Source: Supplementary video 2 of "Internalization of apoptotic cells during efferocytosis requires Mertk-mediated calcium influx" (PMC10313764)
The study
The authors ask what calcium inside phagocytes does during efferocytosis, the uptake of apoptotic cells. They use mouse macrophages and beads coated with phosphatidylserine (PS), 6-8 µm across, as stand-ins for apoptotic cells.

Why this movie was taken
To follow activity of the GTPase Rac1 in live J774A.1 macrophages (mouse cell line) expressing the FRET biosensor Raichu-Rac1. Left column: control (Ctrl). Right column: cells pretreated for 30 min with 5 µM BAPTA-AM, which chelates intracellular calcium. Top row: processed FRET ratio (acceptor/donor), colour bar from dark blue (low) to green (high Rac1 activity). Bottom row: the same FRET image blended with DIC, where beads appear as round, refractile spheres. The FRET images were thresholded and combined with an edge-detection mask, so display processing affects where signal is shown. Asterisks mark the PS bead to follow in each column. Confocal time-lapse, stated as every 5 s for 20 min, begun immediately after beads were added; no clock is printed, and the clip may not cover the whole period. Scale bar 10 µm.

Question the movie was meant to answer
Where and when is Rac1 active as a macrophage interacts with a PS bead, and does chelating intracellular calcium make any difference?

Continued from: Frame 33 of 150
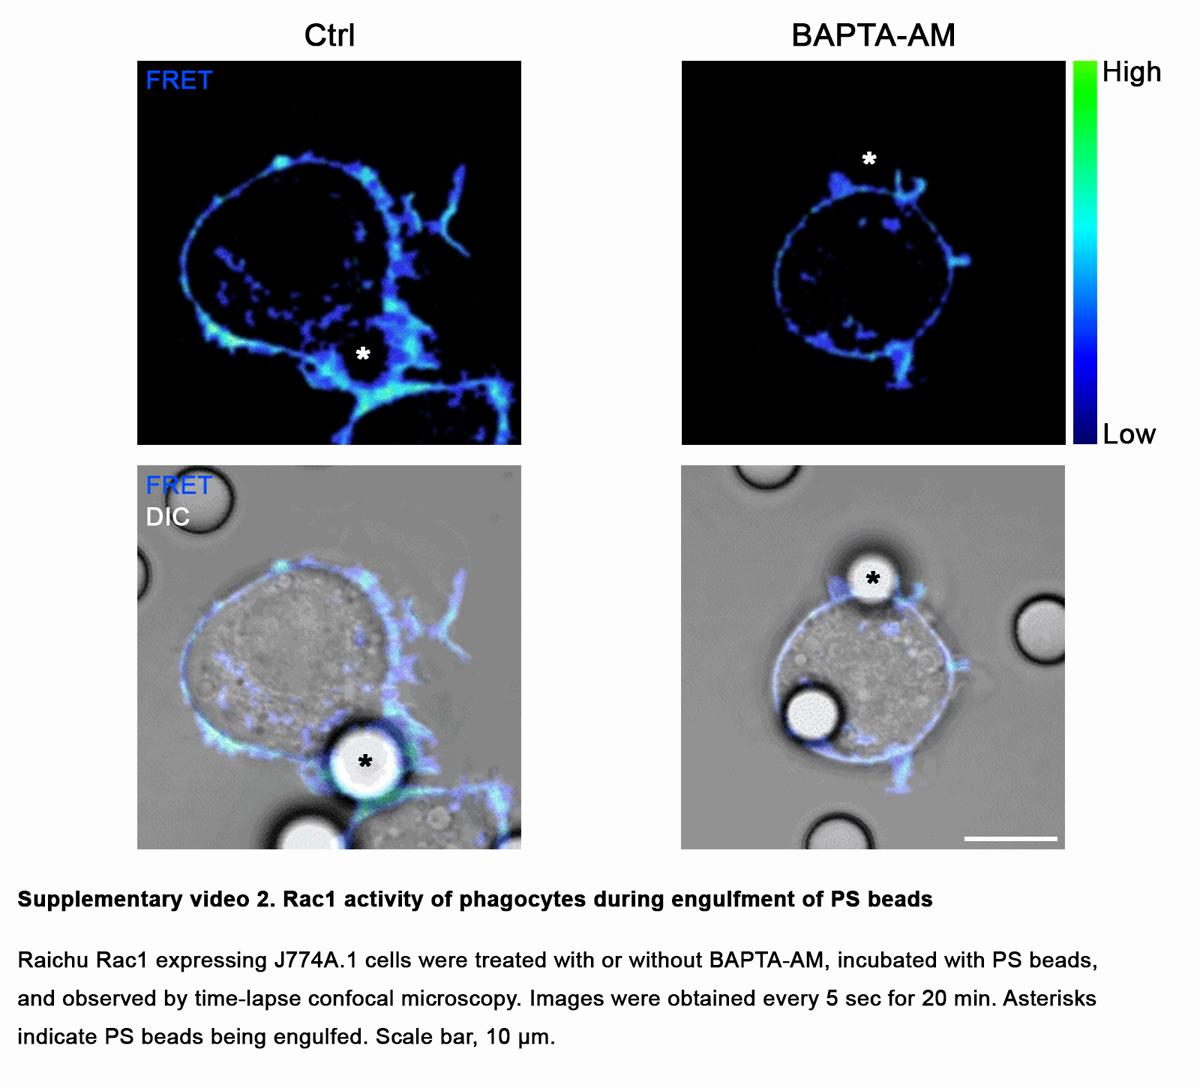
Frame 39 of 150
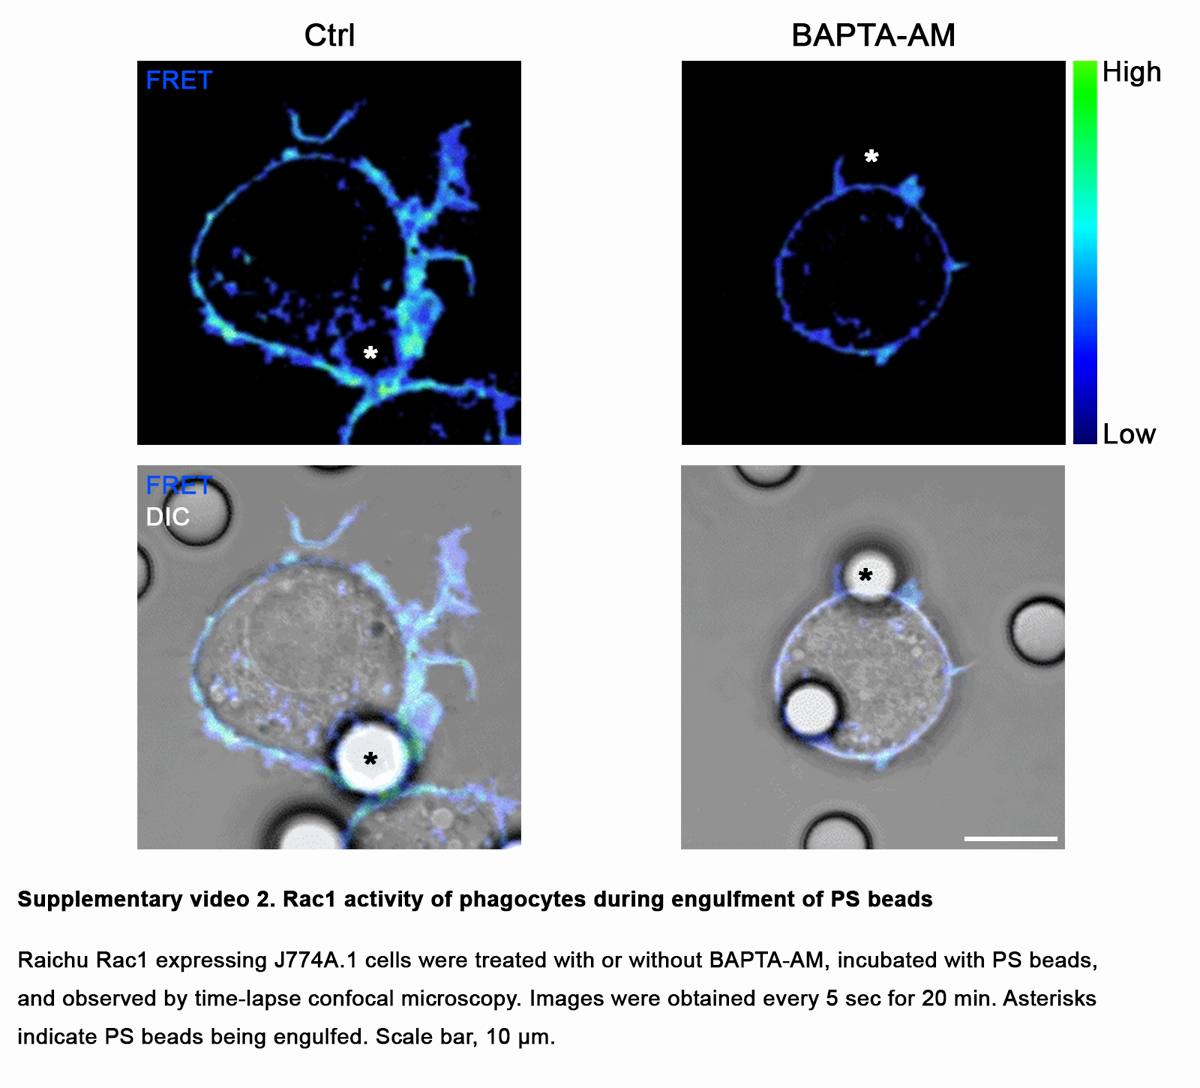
The control macrophage now largely encloses its bead in this plane. The fold on the bead's inner flank swells, then flattens into a smooth cortex that runs past the bead to the neighbour, while the outer arm thickens, so the bead lies within the cell's outline. The bead itself barely moves, so the cell is probably advancing around it rather than pulling it in. Closure is unproven, because the neighbour still borders the far side. Rac1 activity in that fold rises from low to high as it reshapes, then eases, consistent with a local burst of actin assembly followed by inactivation. However, activity also rises briefly across the cell, and a persistent hotspot lies far from the bead. Distant ruffling also grows: the forked process widens into a flap, and an arc appears beyond the cortex, probably a ruffle connected outside this plane.

The BAPTA-treated macrophage still turns over small protrusions: beside the bead, one broadens into a modestly active wedge and the other vanishes, then regrows as a thin spike. A flap elsewhere collapses within a few frames. The bead stays outside.

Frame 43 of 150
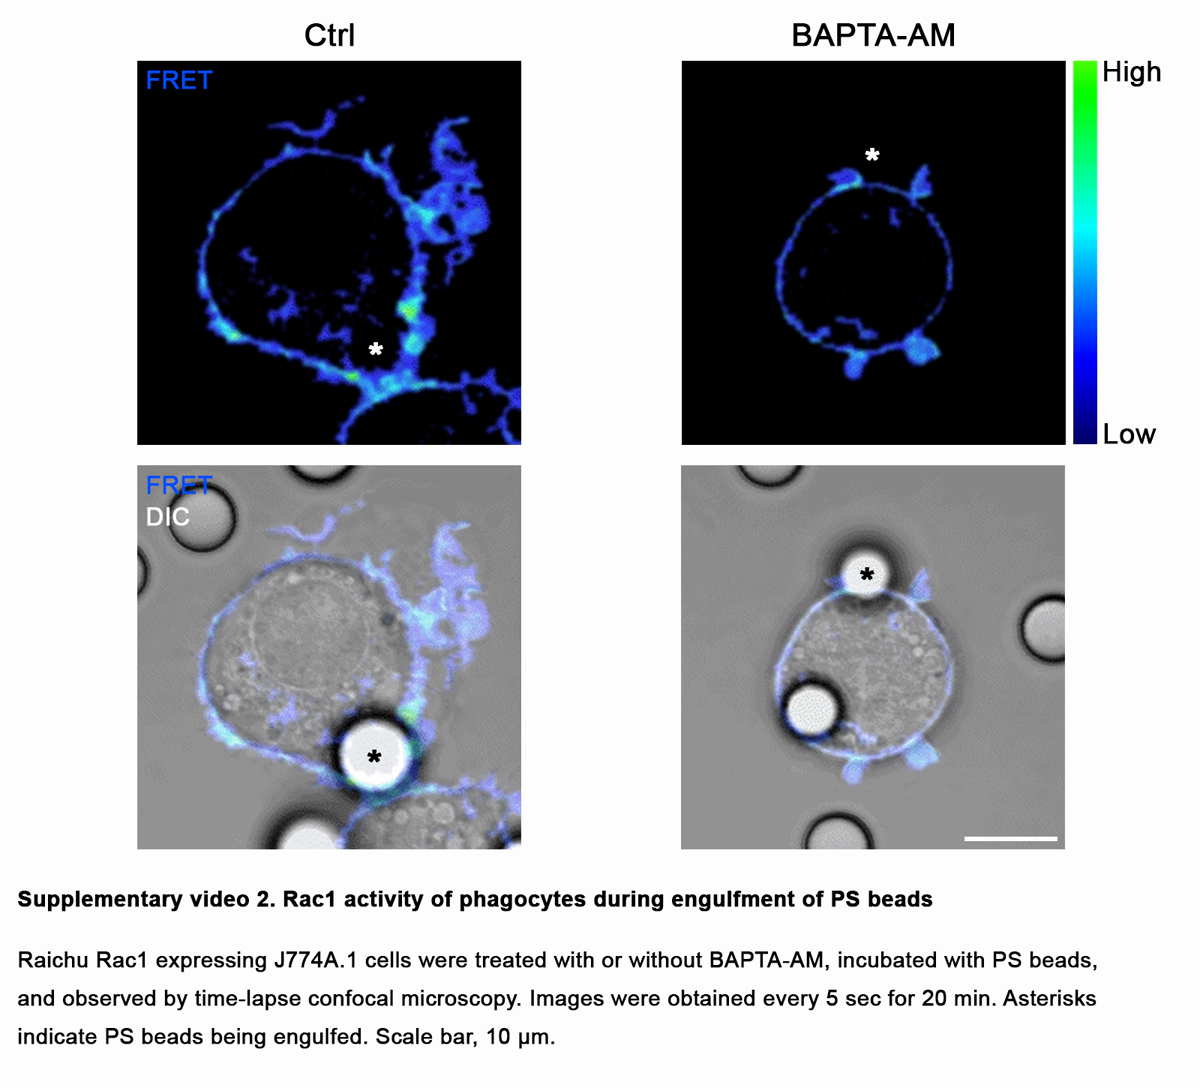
The control macrophage holds its cup while its largest protrusion grows away from the bead. On the bead's outer flank the thick arm compacts into narrower cortex, with Rac1 activity condensing into small, high-activity spots; a similar spot marks the opposite flank near the neighbour. Rac1 activation thus persists beside the bead as protrusion there subsides, perhaps sustaining cup-edge actin, though tighter membrane packing could contribute. The bead shifts by about half a micrometre, partly away from the neighbour, so inward movement may just be starting. The distant flap meanwhile merges with the neighbouring process into a broad, folded veil with low to modest activity.

The BAPTA-treated macrophage pushes out two broad lobes on the side away from its bead, both modestly active. Ragged at first and then rounder, they are probably ruffles, although blebs are possible. Calcium chelation therefore does not limit this cell to thin protrusions, as I suggested. Beside the bead, one spike leans over into a short flap with moderate activity at its base, while the other wedge nearly disappears and regrows. Its deficit so far looks more like failure to organise protrusion around the bead than complete loss of Rac1 activity.

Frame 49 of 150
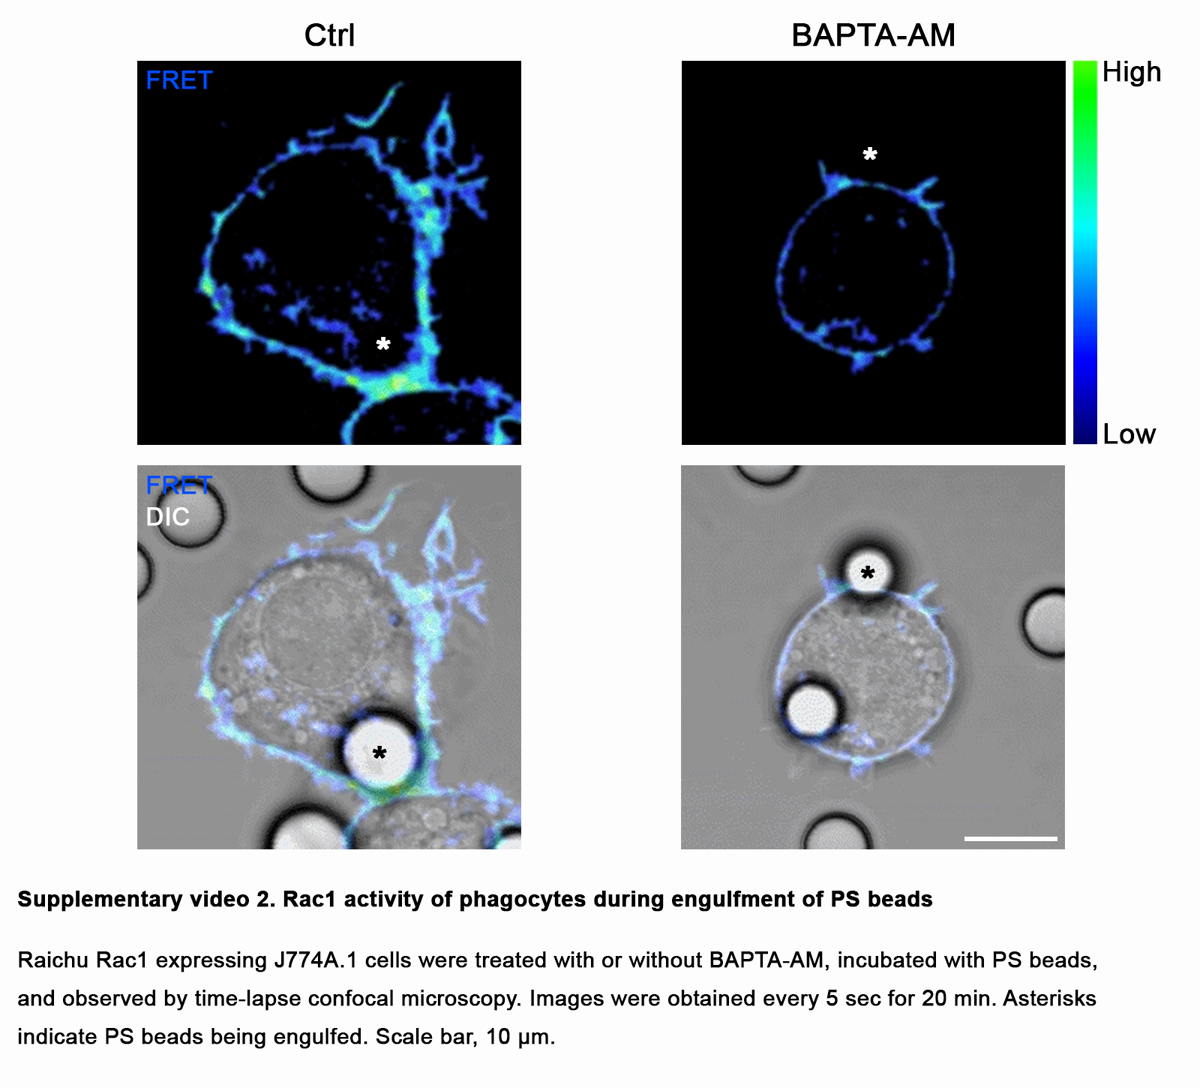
The control macrophage is concentrating Rac1 activity at the outer end of its cup. The separate hotspots on the bead's flank give way to a more continuous, moderately active cortex, while the junction beyond the bead thickens and rises to high activity. This fits actin assembly at a closing cup rim, but Rac1 activity also rises elsewhere in the cortex, and the neighbour's membrane meets the rim here, so closure and the source of the signal remain unresolved. The cell tapers toward the bead, which now sits more fully inside its outline after only a slight inward shift. Its distant veil meanwhile breaks into thin, branched processes over a more active base, so protrusion there is being dismantled or reshaped rather than stopped.

The BAPTA-treated macrophage loses its two far-side lobes in turn, leaving small, low-activity remnants; their collapse still does not distinguish ruffles from blebs. Beside the bead, its flap becomes a pointed wedge and the other projection a forked spike. Both remain modestly active, but neither advances around the bead, which supports a coordination defect in this cell.

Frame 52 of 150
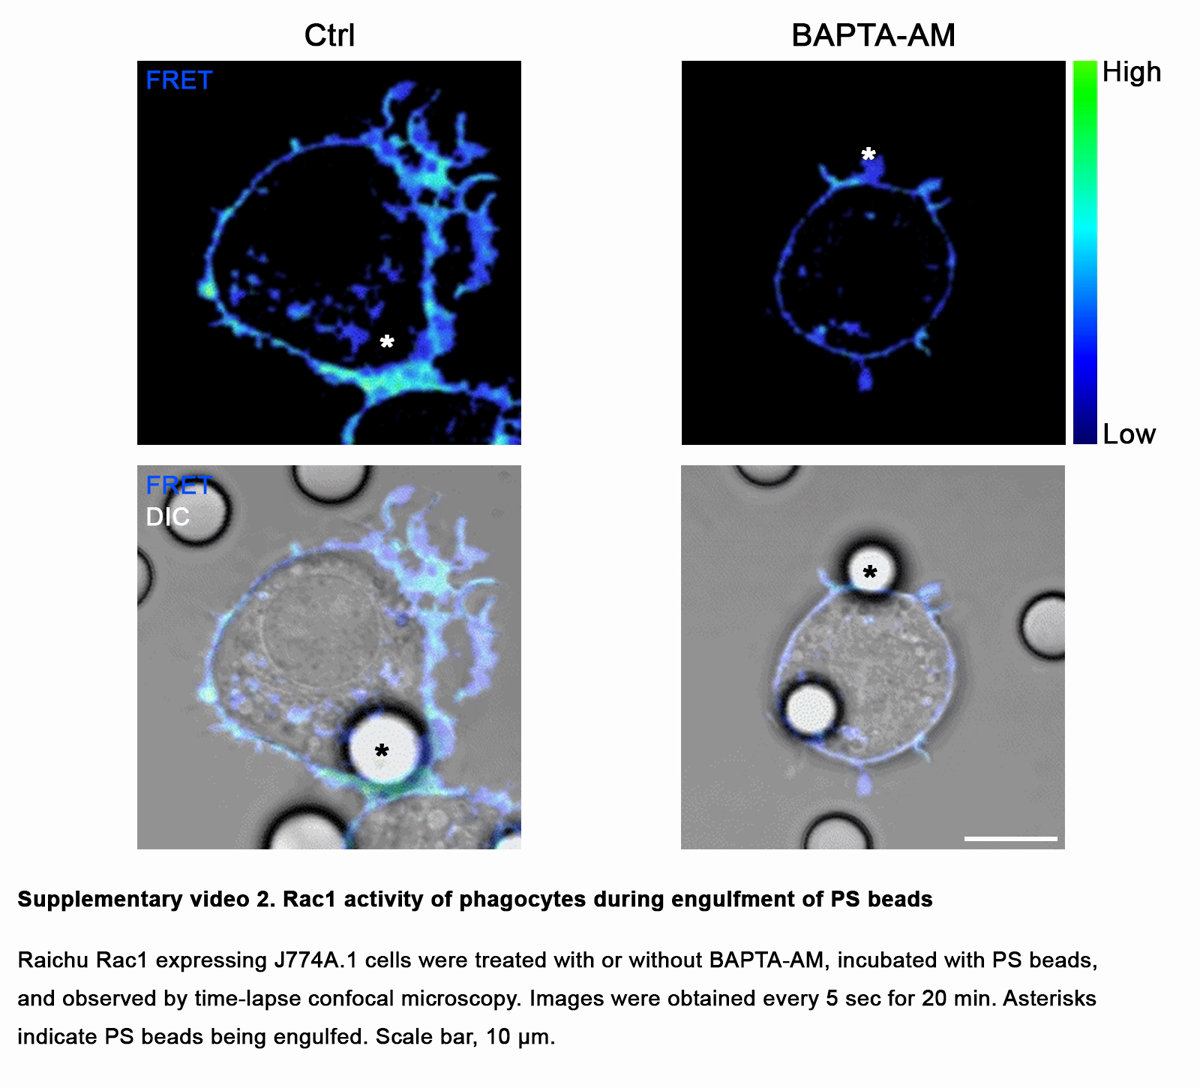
The control macrophage holds its cup and is slowly drawing its bead in: the bead shifts by about 0.6 µm, continuing a drift away from the neighbour and toward the nucleus that began after the cup surrounded it. Contraction or flow of the cortex around the cup could do this, and so could the cell moving over the bead. Rac1 activity drops from high to moderate in the thick junction at the bead's outer end and eases throughout the cortex, but within one image and in the neighbour too, so this is probably a change in the whole image rather than inactivation after cup extension. The junction remains about twice as active as the cortex opposite the bead. A low-activity bulge also swells on the bead's outer flank. Away from the bead, the thin branches multiply and thicken into a large, folded fringe, while a new flap appears beyond the adjacent cortex, so ruffling is still expanding.

The BAPTA-treated macrophage now shows a low-activity knob overlapping the near side of its bead, between the two existing projections. It could be the start of a sheet over the bead, but it has only just appeared. A stalked knob also extends on the far side, so protrusion remains scattered, and the bead stays outside.

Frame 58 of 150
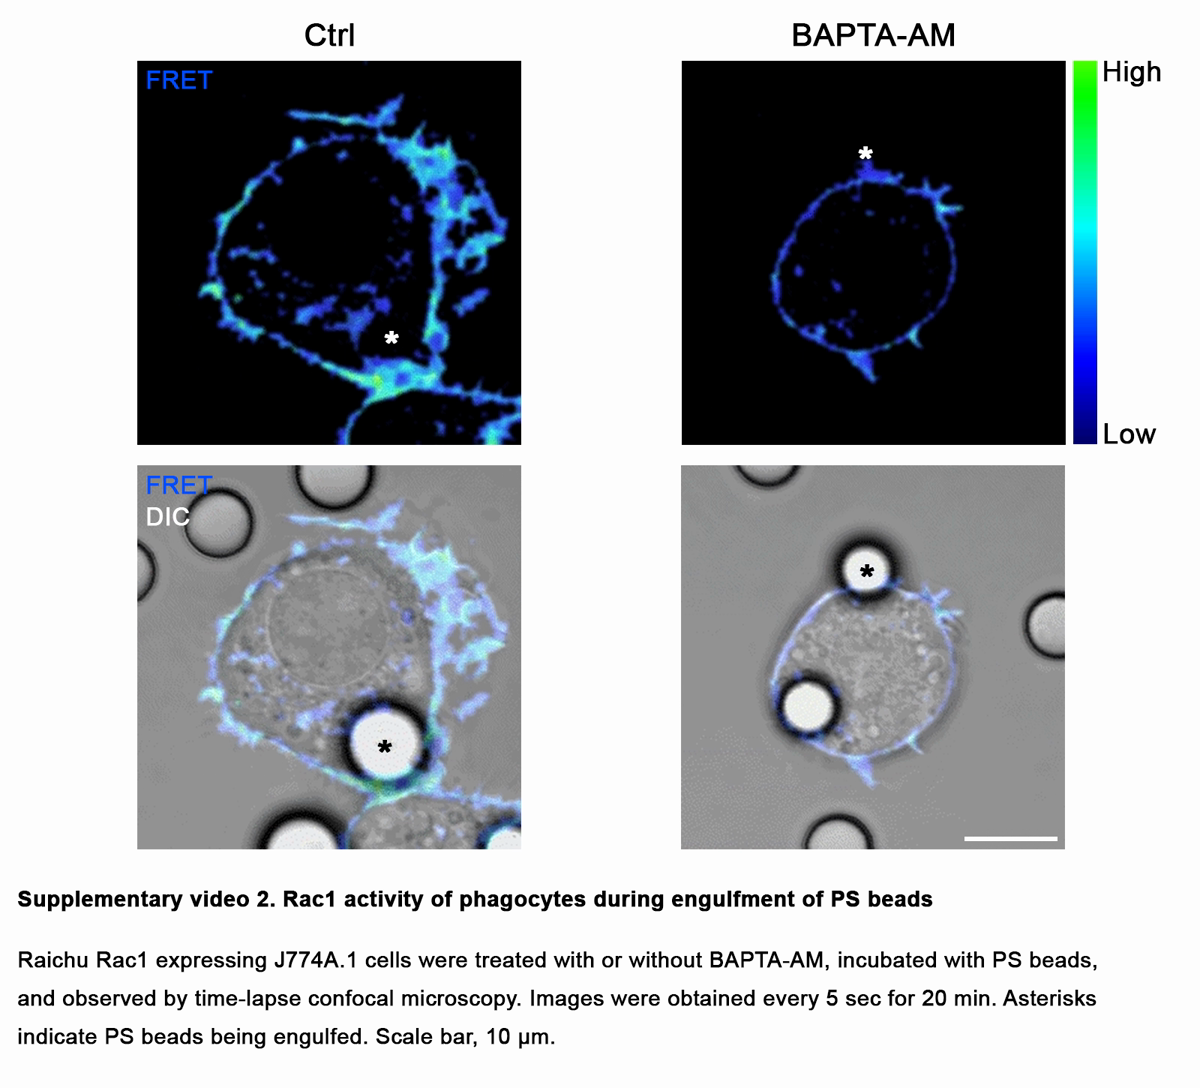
The control macrophage keeps its strongest bead-side Rac1 activity at the outer end of the cup, where a high-activity spot reappears in the thick junction with the neighbour. The bead has now been carried about 2 µm deeper than when the cup first surrounded it in this plane, away from the neighbour and closer to the nucleus, and membrane fills the widening space behind it. The low-activity bulge on its flank shrinks to a small knob. Rac1 activity thus persists behind the bead while protrusion around it subsides, which fits a cup rim still maintaining actin during slow inward transport. Activity across the cortex fluctuates from image to image, with no clear lasting fall in this interval. The distant fringe contracts into a compact, more active folded mass, while a thin strip emerges beyond the cortex, probably the edge of a ruffle joined outside this plane.

The BAPTA-treated macrophage does not develop the knob over its bead into a sheet: it flattens to a low-activity patch, and one flanking projection disappears. On the far side a thin-walled loop swells and collapses within a few frames, leaving a wedge; it could be a ruffle or a bleb. The other projection becomes a spiky tuft angled away from the bead. This cell remains capable of rapid membrane remodelling under calcium chelation, but still does not organise a cup.

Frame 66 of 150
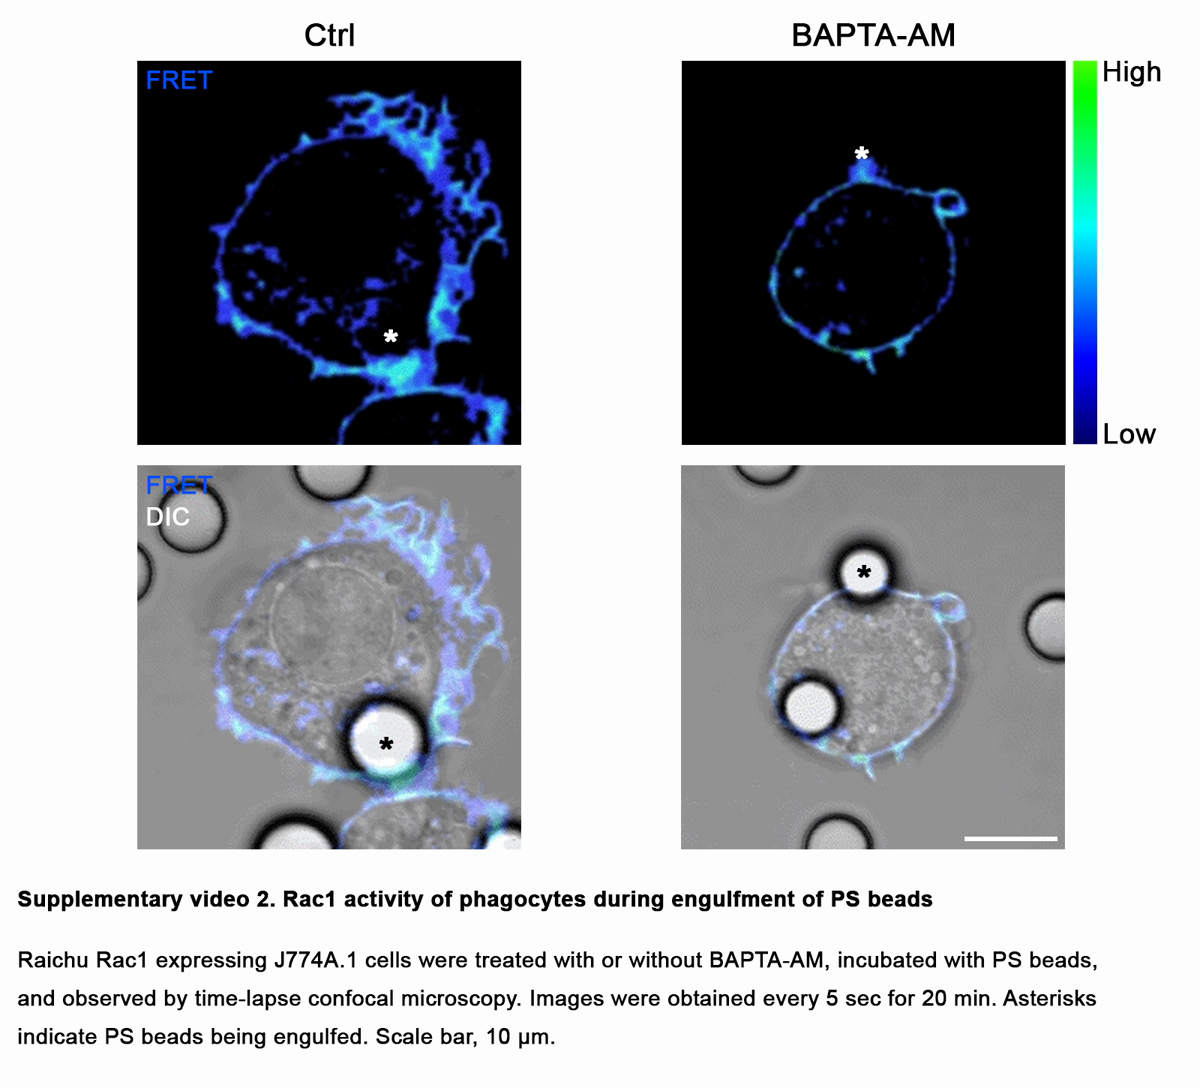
The control macrophage keeps a thick cap of membrane at the outer end of its bead, and the neighbour now helps show whose it is. The neighbour's edge begins to separate, leaving only a narrow connection, yet the cap stays on the control cell's side with moderate Rac1 activity. Much of the junction signal I could not assign is therefore probably the control cell's own cup rim, where Rac1 may still be sustaining actin. Cortex along one bead flank also thickens, while the bead hardly moves, so closure remains possible but unproven. Away from the bead, the compact ruffle reopens into long, branching and looping processes, so competing protrusion continues.

The BAPTA-treated macrophage keeps its spiky tuft for several images, then rearranges it into a two-pronged fork whose tips meet in a loop, more like a folding ruffle than a bleb. Beside the bead, its low-activity patch becomes a small knob with a modestly active base, but still does not spread. Calcium chelation continues to leave active protrusion without enclosure.

